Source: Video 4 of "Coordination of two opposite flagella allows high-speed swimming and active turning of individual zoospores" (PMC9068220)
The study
The authors film zoospores of the plant pathogen Phytophthora parasitica (isolate 310), the free-swimming spores that spread through water to host plants, and combine the films with modelling to study how single cells move. Each zoospore has an ellipsoidal body with a groove, about 9 by 5 µm, and two different flagella: an anterior one bearing hair-like mastigonemes and a longer, smooth posterior one.

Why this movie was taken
It follows one zoospore over a long path at high magnification, as part of the description of individual swimming. The cell is untreated and unlabelled, in a water film about 100 µm thick on a glass slide without a coverslip. Single panel, transmitted bright field (greyscale, no fluorescent marker), 40× objective with a high-speed camera. The printed clock runs from 0 to 1210 ms, which works out at about 2.5 ms per distinct frame; many file frames are duplicates. Scale bar 20 µm. The paper does not identify the small dark marks in the background.

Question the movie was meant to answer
How do the position, path and body orientation of a single zoospore change over about one second in water?

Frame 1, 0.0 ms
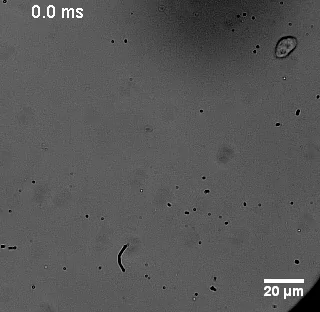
The system is a single *Phytophthora parasitica* zoospore, the wall-less, short-lived cell that carries this oomycete through water to a host root, living on stored reserves and unable to divide. Two flagella normally drive it. The anterior one sends waves from base to tip, and its stiff mastigonemes reverse the thrust so that it pulls the cell forward; the smooth posterior one trails, and is generally thought to push or help steer. At this size viscosity overwhelms inertia, so the cell moves only while its flagella work, and any turn must come from a change in their beat. Zoospores of this group commonly roll about the long axis as they swim, tracing a helix. The movie tests how path and body orientation change together over about a second.

At time zero the zoospore is a smooth, intact ovoid near one edge of the field, with granular cytoplasm probably packed with vesicles and reserves. It has kept its elongated form, unlike the rounded, walled cyst it would become on settling. Its long axis lies oblique, and one flank looks flatter, possibly the groove side. Neither flagellum is resolved, so this frame alone cannot show which end leads or whether it is swimming. The curved dark rod and scattered specks remain unidentified.

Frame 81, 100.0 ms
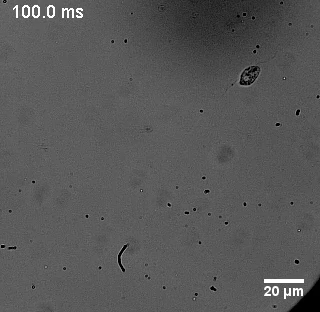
The zoospore is swimming, not drifting: it has covered about 23 µm, roughly two body lengths, in 100 ms (near 230 µm/s), at nearly constant speed along an almost straight path. With so little inertia, such steady progress needs continuous flagellar thrust. The specks stay still, although if they are stuck to the glass they cannot rule out flow.

The cell's polarity is now clear. A thin flagellum extends ahead of the narrower end and must be the mastigoneme-bearing anterior one; the posterior flagellum trails behind, visible by 75 ms. Dark dots run outward along the anterior flagellum, one behind another, at nearly 150 per second. They are best read as wave crests seen end-on, two per beat, so waves travel from base to tip at about 73 beats per second, as expected of a flagellum that pulls because its mastigonemes reverse the thrust.

The long axis starts about 10° off the path and turns several degrees toward it. The outline narrows while the anterior flagellum's sideways swing shrinks until the beat is almost edge-on. Both changes together favour a body rolling about its long axis, carrying its beat plane with it; the oblique internal line that appears and gives way to coarse granules may be the groove passing through view, although focus also changes.

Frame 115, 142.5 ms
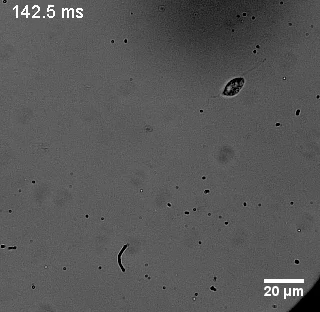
The zoospore keeps swimming at the same pace, about 10 µm in 42 ms (near 230 µm/s), so its thrust has not changed noticeably. Its body continues to roll rather than steer: the long axis turns by only a few degrees and lies close to the direction of travel, while the outline becomes slimmer with a more pointed front. A change in tilt could add to the slimming.

The anterior flagellum keeps beating at about 73 per second. Its travelling dark dots fade after about 130 ms, as its sideways swing begins to widen again. That fits a beat plane that has just turned past edge-on, so that crests are no longer seen end-on; attached material would not come and go with the beat. The posterior flagellum now trails as a long, nearly straight thread, with no sweep that would signal a sharp turn.

A pale patch persists in the front half of the granular cytoplasm. It could be the water-expulsion vacuole, which lies anteriorly in *Phytophthora* zoospores and cycles over seconds, too slowly to follow here.

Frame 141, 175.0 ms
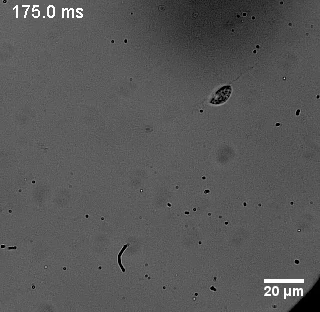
The zoospore keeps its heading and pace, advancing about 7.5 µm in 32 ms (still near 230 µm/s), while its body probably continues to roll. The long axis barely turns, but the outline becomes lopsided: one flank stays rounded while the other flattens and looks notched near the front. The pale patch shifts from inside the body to this flattened flank. That weakens my vacuole suggestion, because the groove turning into profile would explain both changes, although a focus change could still contribute.

The anterior flagellum now shows its bending in profile, alternating between a nearly straight line and an S-curve at the same rate as before, about 74 beats per second. Its sideways swing roughly doubles over the interval while the frequency holds, so the roll is probably bringing the beat plane round to face the viewer rather than the flagellum beating harder. It appears to leave the flattened flank behind the tip, fitting the known insertion of both flagella in the groove. The posterior flagellum trails with only gentle bends, showing no steering sweep.

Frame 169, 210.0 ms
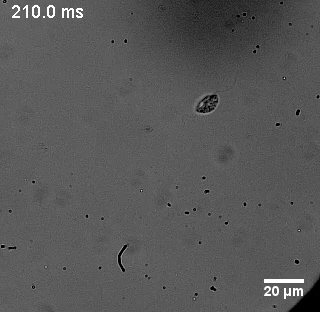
The zoospore keeps its thrust and heading, advancing about 8 µm in 35 ms (still near 230 µm/s), and its trailing flagellum now shows clear bends. The posterior flagellum looks nearly straight until about 180 ms, then curves, and by 205 to 210 ms bends sharply close to the body. Drag should draw a passive thread out behind the cell, so these bends are probably active. They need not have just begun: the anterior flagellum's sideways swing widens over the same interval at an almost unchanged beat, so the rolling body is probably turning the beat planes of both flagella into view together. The long axis shifts by only a few degrees, so the bends have not produced a turn. The anterior flagellum, faint and partly resolved, forms a hook ahead of the cell.

The flattened flank fills out and the pale patch lies inside the outline again, as expected if the body is still rolling or rocking. An enclosed vacuole therefore remains possible, alongside the groove.

The front crosses a dark speck without slowing or swerving, so the two probably lie at different depths.

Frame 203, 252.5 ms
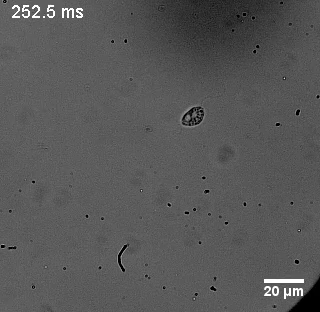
The zoospore's posterior flagellum bends continuously while thrust stays steady: the cell advances about 10 µm in 42 ms (still near 230 µm/s). Every 5 ms or so this flagellum swaps between running sideways from the rear before curving away and rising more directly backward before bending sideways. Such switching is much faster than the gradual change in the body's outline, so rolling alone cannot cause it and travelling bending waves are the better explanation. The anterior flagellum is faint, but it swings widely to either side, as if its beat is now seen face-on.

The course begins to curve gently, by about 6°, while the long axis holds its direction and so comes to lie several degrees to the other side of the path. A body axis that swings from one side of the path to the other is what helical swimming looks like in projection.

The body's outline broadens, probably as it rolls to show a wider face. The pale patch becomes a sharply bounded oval near the front, which favours a vacuole over the groove. Its apparent enlargement is probably due to roll or focus, since 42 ms is short for a vacuole to fill. A second pale streak farther back may be part of the groove.

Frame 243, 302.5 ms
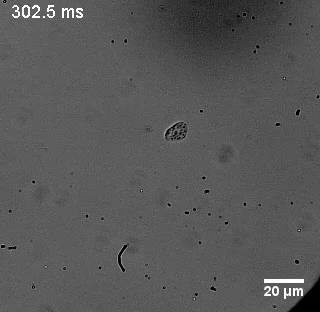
The zoospore keeps its speed, advancing about 11 µm in 50 ms (near 230 µm/s), so thrust still balances drag, while its course goes on curving slightly. The long axis holds its direction, so the gap between body and path widens to more than 10°. The cell is therefore travelling at an angle to its own axis, which fits one part of a helical cycle; a small lateral push from the flagella would look the same.

The posterior flagellum keeps changing shape: it alternates between an arch that runs sideways and a line that rises more steeply from the rear, the two often only 5 ms apart. This fits continued active beating.

From about 285 ms the flagellum fades, and the pale oval gives way to coarse, evenly scattered granules. The oval could be a vacuole emptying, but its loss alongside the flagellum favours roll or a small depth change, such as helical swimming would bring, shifting both out of focus. The speck the cell crossed reappears behind it in place, supporting separation in depth.

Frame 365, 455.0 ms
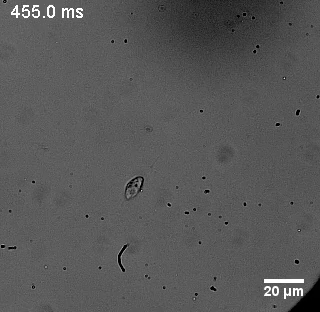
The zoospore keeps its thrust, covering about 35 µm in 152 ms (near 230 µm/s), while its course bends gently throughout. Its heading swings by a little over 10°, and from about 330 ms the long axis swings the same way by about 20°, closing most of the gap that had opened between body and path. The body catching up with the path without a stop fits one arc of a shallow helix seen in projection, better than a separate steering stroke.

The broad, granular outline narrows into a slim, pointed profile around 380 to 420 ms, and the anterior flagellum then appears as a thread with little sideways swing, as if its beat is edge-on again. Both last looked like this between about 100 and 160 ms. If the slim view recurs every half turn, the body takes roughly half a second to roll once. Pale patches reappear inside the outline by 430 to 455 ms, so the earlier loss of the pale oval is better explained by roll or focus than by a vacuole emptying. Whether they are vacuole or groove is still unclear.

From 405 ms the posterior flagellum trails almost straight, so the visible part makes no large steering sweep during this turn.

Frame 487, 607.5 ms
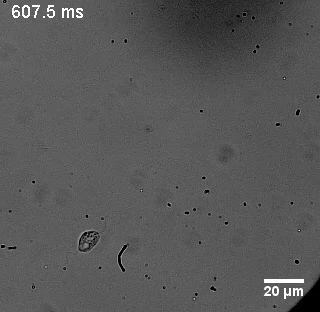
The zoospore is probably following a shallow helix, because its gentle turn now reverses without any loss of thrust. It covers about 35 µm in 152 ms (still near 230 µm/s), while its heading swings back by more than 10° and its long axis by only about 5°. The path therefore crosses over the body axis again, leaving the cell tilted to the same side of its course as at the start. That favours one cyclic rolling motion over a lasting steering asymmetry, although two small opposite corrections could look the same.

The body widens steadily from its slim profile, and the anterior flagellum's sideways swing is broad around 485 to 560 ms, then shrinks again. Outline and beat plane turning together point to a roll of the whole cell taking roughly half a second per turn. The pale oval near the front returns about 350 ms after it was last seen, so it is a persistent structure, probably the vacuole.

Both flagella become clearly visible again by 555 ms. The anterior one changes from a hook to a wavy thread, beating at about 74 per second as it did early on, while the posterior one arches sideways behind the rear. Both are therefore bending during continued forward swimming, so a curved posterior flagellum alone does not signal a sharp turn.

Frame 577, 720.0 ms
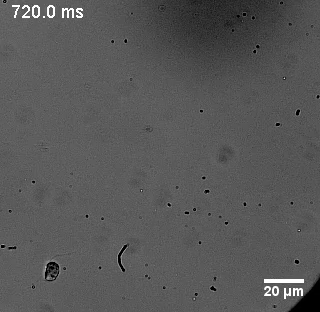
The zoospore breaks out of steady swimming into an abrupt turn, and its anterior flagellum stops its regular beat just as it does so. Until 700 ms the cell keeps to about 230 to 240 µm/s, with a gentle change of heading and a slimmer, front-notched outline, consistent with continued rolling. Crests travel outward along the anterior flagellum at about 75 beats per second until about 695 ms; after that no regular train can be followed, and a thin, dotted thread lies along the old course. Then, from 700 ms to 720 ms, the cell advances only about 2 µm (near 100 µm/s on average), and its long axis swings by roughly 30°, opposite to the preceding drift. The slow roll or shallow helix that may explain the earlier bends cannot easily account for so fast a change.

With negligible inertia, braking this abrupt follows directly from a loss or redirection of pull, and its timing points to the anterior flagellum. The stroke that turns the body is not resolved. The posterior flagellum still lies largely along the old course, now leaving the cell at an angle, suggesting that the body has pivoted ahead of it. The body also looks shorter and more compact, probably because it has tilted out of the plane; lost motility or encystment cannot be inferred from this.

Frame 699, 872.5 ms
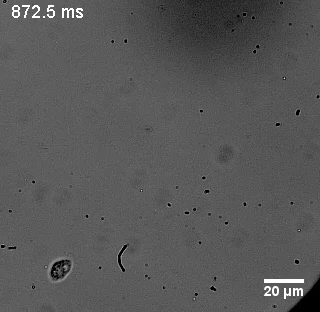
The zoospore nearly stops travelling and pivots, turning the abrupt swing of the last note into a near reversal. It holds its place until about 745 ms, when its body is most compact, then creeps at about 35 to 40 µm/s, roughly a sixth of its cruising speed, partly back toward where it came from. Meanwhile the long axis sweeps on the same way, by about 130° before 795 ms and only 20° or so afterwards. If the pale oval marks the front, as before, that end now leads; backing up is less likely.

With negligible inertia, this rotation needs active torque while net thrust is small. The posterior flagellum is unlikely to supply it: until about 745 ms it lies as a nearly straight thread that barely changes shape while the body turns under it. The anterior flagellum is the likelier source. It forms a short arc by the front at 722 to 730 ms, then is not resolved until about 845 ms. Other films of this species show it switching from regular waves to strong asymmetric strokes during turns. From about 850 ms small arcs appear close to the front, first on one side and then on the other, as if a regular beat is restarting.

The body's growing halo suggests a depth change. The body lengthens again without rounding into a cyst, and the pale oval persists through the pivot, supporting a vacuole.

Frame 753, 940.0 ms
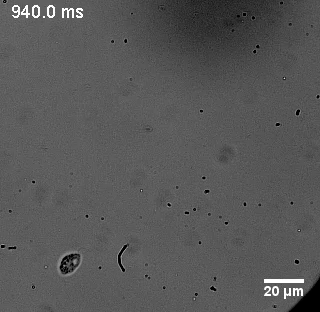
The zoospore is coming out of its turn and rebuilding forward thrust on the new, nearly reversed heading. It advances about 5.5 µm in 67 ms, at roughly 60 µm/s until 905 ms and then near 100 µm/s, up from the earlier creep but still under half its cruising speed. With negligible inertia, this gain means that net flagellar thrust is itself rising over tens of milliseconds.

The long axis now barely turns, and the cell travels toward the end holding the pale oval, within about 15 to 20° of that axis. This supports the front leading, not backing up.

The anterior flagellum is already beating regularly. It curves close to one side of the front and then the other, its hooked waves repeating at first about 57 and then about 63 times per second, against nearly 75 before the turn. Frequency is thus down by about a fifth while speed is down by more than half, so a slower beat alone is unlikely to explain the weak thrust. The posterior flagellum remains unseen; if it is still idle, as it was early in the pivot, its missing push could be part of the shortfall, although weaker anterior strokes or a nearby surface could also slow the cell.

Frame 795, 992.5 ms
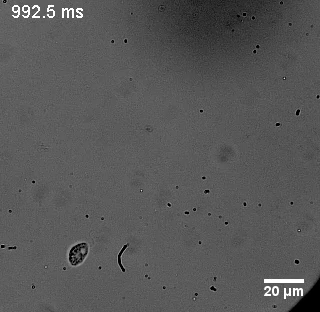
The zoospore has settled into directed swimming on its new heading, but its thrust seems to have levelled off rather than continued to climb. It covers about 6 µm in 52 ms (near 120 µm/s) at a similar pace in both halves of the interval, still about half its cruising speed. The body stays elongated in view, so a steep climb or dive hiding much of its speed is unlikely; net flagellar thrust is probably still reduced.

The anterior flagellum is active ahead of the pale-oval end, which confirms that the front leads. It curls into an arc at 950 ms, becomes a wavy thread by 975 to 985 ms, then appears as a short, faint curve near the body. These are phases of one regular beat, about 66 per second, only a tenth below cruising. The anterior flagellum has therefore recovered its rhythm sooner than the cell has recovered its speed. The long axis turns by only several degrees, into closer line with the path, as the turning torque fades. The posterior flagellum remains unresolved, so its contribution is unknown.

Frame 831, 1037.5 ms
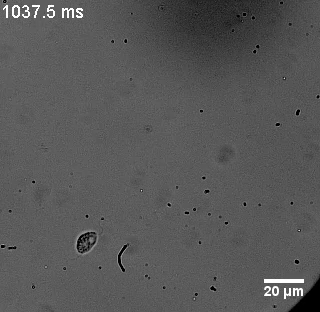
The zoospore is still rebuilding its thrust: it advances about 7 µm in 45 ms (near 155 µm/s), up from 120 µm/s but still about two-thirds of its earlier cruising speed. The levelling-off in my last note was therefore only a pause, or a small speed difference hidden by the short interval.

The anterior flagellum passes from wavy thread to hooked arc and back again in a steady beat of about 67 per second, hardly faster than in the last interval. What does change is the rear: a short thread appears there from about 1015 ms and changes shape from frame to frame, probably the posterior flagellum beating again. The rise in speed coincides with its return, which suggests that it adds thrust, although it may only have come back into focus.

The long axis turns by about 10°, in the opposite sense to the pivot, and crosses the path to end some 10° to its other side, so a turning torque is still acting. The pale oval becomes less distinct for a time, probably through focus.

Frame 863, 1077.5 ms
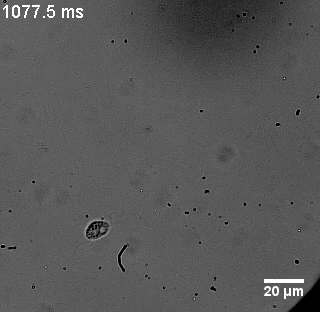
The zoospore has nearly regained its cruising thrust while still correcting its course. It advances about 8.5 µm in 40 ms (near 210 µm/s, against about 230 before the turn), so recovery from the near-stop has taken roughly 300 ms, far longer than the braking did.

Its long axis swings on by about 15 to 20°, mostly before 1057.5 ms, and the path bends the same way. Uneven flagellar beating is the likelier source of this torque. A helical wobble would need the body to roll, yet the broad face and the wide sideways swing of the anterior flagellum both stay in view.

Both flagella now beat during the forward swimming. The anterior one hooks ahead of the front at 1050 ms and is wavy by 1070 ms, at close to 70 beats per second, while the posterior one trails from the rear as a gently curved thread that changes shape within a few milliseconds. How they share the thrust cannot be read. The pale oval is distinct again from 1045 ms, so its brief fading was probably a focus change, not a vacuole emptying.

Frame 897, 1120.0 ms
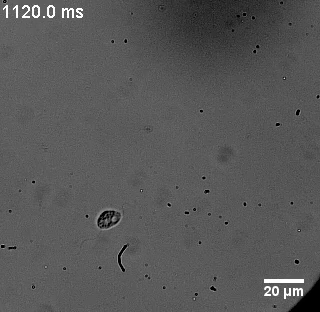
The zoospore is swimming straight on its new heading, with both flagella bending, but it has not fully recovered its thrust. It advances about 8 µm in 42 ms (near 185 µm/s, roughly four-fifths of cruising), at a similar pace in both halves. My last note therefore put recovery too close to complete, although the difference from 210 µm/s is near the measuring error over so short an interval.

The long axis now holds almost constant, some 10° off the path, so the correction just described has ended without a further turn. The outline and the pale oval near the front also change little, suggesting little roll over this interval.

The anterior flagellum goes from a hook to a wavy thread reaching ahead by 1105 ms, then rises to one side of the front. The posterior one bends into an S-curve at 1090 ms and arches well behind the rear by 1120 ms. Steady heading despite these changing shapes suggests that their sideways forces largely average out over the beat.

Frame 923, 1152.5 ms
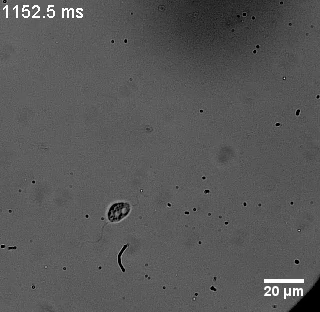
The zoospore holds a steady but still reduced thrust on its new course, advancing about 6 µm in 32 ms (near 185 µm/s, unchanged from the last interval). Net thrust has therefore probably levelled off at about four-fifths of cruising, so the earlier 210 µm/s may have been a brief peak or measuring error.

The long axis turns gradually by several degrees, closing most of the roughly 10° gap between body and path without bending the course much. Slight flagellar asymmetry or a slow wobble about the helix could each do this. The pale oval keeps its place near the front, giving little sign of roll.

Both flagella keep bending. The anterior one hooks at 1130 ms, reaches ahead as a wavy thread by 1135 to 1140 ms, then curls close to the front again. The posterior one leaves the rear and bends sideways, shifting between arch and S-curve. A stationary speck emerges from beneath or above the rear, undisturbed, so it probably lies at another depth.

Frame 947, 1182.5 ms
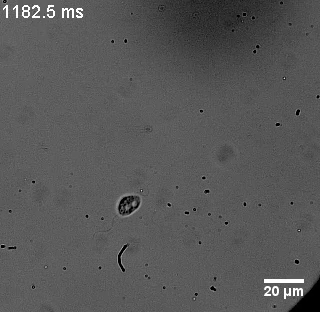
The zoospore swims on under steady thrust, advancing about 6 µm in 30 ms (near 205 µm/s) along a straight path. That lies between the last two cruising estimates and only slightly above 185 µm/s, so the plateau I proposed at four-fifths of cruising is not secure; thrust may still be creeping upward.

The long axis turns only a few degrees, toward the side where the anterior flagellum repeatedly curves, and a sideways component to its pull could supply the small torque. That flagellum shifts between arch, short upright curve and loop ahead of the front in a regular cycle of about 14 ms, or 71 beats per second, almost its rate before the turn. It sweeps close to a stationary speck without shifting it, so the speck is probably stuck down or at another depth.

The posterior flagellum switches between a stepped bend and a sideways trail on almost every 2.5 ms frame, so it probably beats faster than the anterior one, too fast for this frame rate to fix its period. The pale oval stays near the front with a smaller patch behind it, and the anterior beat stays broad in view, again suggesting little roll.

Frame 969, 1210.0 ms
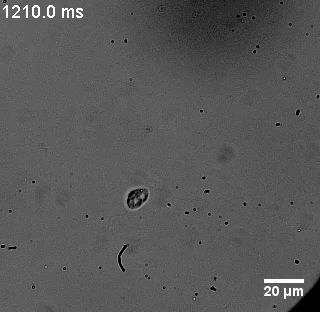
The zoospore ends the movie in steady forward swimming, advancing about 5.5 µm in 27 ms (near 200 µm/s). Its thrust has therefore held since the last interval, just below the earlier cruising value. Path and long axis stay within several degrees of each other, so no strong turning torque is evident.

Both flagella keep bending: the anterior one loops beside the front at 1182.5 and 1195 ms and reaches farther ahead in between and afterwards, while the posterior one alternates between a stepped bend and a sideways trail. The anterior loops return after about one cycle of its 14 ms beat, so the flagellum is in regular forward mode; the posterior one changes faster. The pale oval stays in view near the front. The front passes across the speck without moving it, which favours separation in depth.

Overall, this cell reorients mainly through one brief near-stop and pivot between two fairly straight runs; the trigger remains unseen.

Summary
This *Phytophthora* zoospore swims because its flagella keep working against viscous drag. The anterior one, known from other work to pull through its mastigonemes (PMC7718214), sends waves from base to tip about 73 to 75 times a second; the posterior one trails and also beats. Until about 700 ms the cell cruises near 230 µm/s along a shallow helix. Its heading swings by about 20° one way (roughly 200–450 ms) and then back, the long axis leans first to one side of the path and then the other, and the outline and anterior beat plane narrow and broaden together, as if the body rolls about once every half second.

Near 695–700 ms the anterior flagellum's regular waves stop, forward progress drops sharply and the body begins to swing. The cell almost stops and pivots, finishing most of the rotation by 795 ms. The posterior flagellum lies nearly still early in the pivot, so the anterior one probably drives it, but its stroke is not resolved.

From about 850 ms the anterior flagellum beats regularly again, at first below 60 per second, and the cell accelerates on a nearly reversed course, front end leading. The posterior flagellum reappears from about 1015 ms, and the cell ends near 200 µm/s. It never rounds into a cyst, so the near-stop was a reorientation, not settling.

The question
The movie answers this clearly for position and in-plane orientation. The zoospore covers about 160 µm in a nearly straight line by 720 ms (0, 252.5 and 720 ms). It pivots through roughly 180° while hardly travelling (about 700–872.5 ms), then returns about 55–60 µm on a nearly opposite course (1077.5 and 1210 ms). It finishes about 105 µm from its start. During both runs the long axis stays within about 10 to 20° of the path; during the turn, rotation and travel come apart.

Roll is supported before the turn, where body outline and beat plane change together, and is not evident afterwards, when the anterior beat stays broad in view. Tilt and depth are answered only partly, since a flat view cannot separate them from focus. The halt of the anterior waves is seen, but the turning stroke and the trigger are not, and one turn cannot show what is typical.

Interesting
1. The zoospore brakes within tens of milliseconds but takes about 300 ms to recover most of its speed, even though its anterior flagellum beats regularly much earlier. At about 925 ms that beat is near 63 per second, some five-sixths of its cruising rate, while the cell makes less than half its cruising speed. The posterior flagellum, unseen until about 1015 ms, may be the missing thrust; in another film of this set it hangs limp while the anterior one resumes its waves and speed climbs slowly. I am confident of the timing, less so of the cause, because weaker strokes, depth or a nearby surface could also slow the cell. Filming many turns with both flagella in focus would test this.

2. The posterior flagellum bends repeatedly during straight swimming, changing shape on almost every 2.5 ms frame, so it is not just a passive rudder. Whether it adds thrust, balances torque or affects roll is a guess. Its waveform could be traced at higher frame rates, and swimming compared after it is removed by laser.

3. A pale oval near the front comes and goes with the body's apparent roll, persists through the pivot and stays in view once rolling is no longer evident. It is probably the water-expulsion vacuole, with moderate confidence; the groove remains possible. Filming a held cell for many seconds, or changing osmolarity, should show whether it fills and empties.

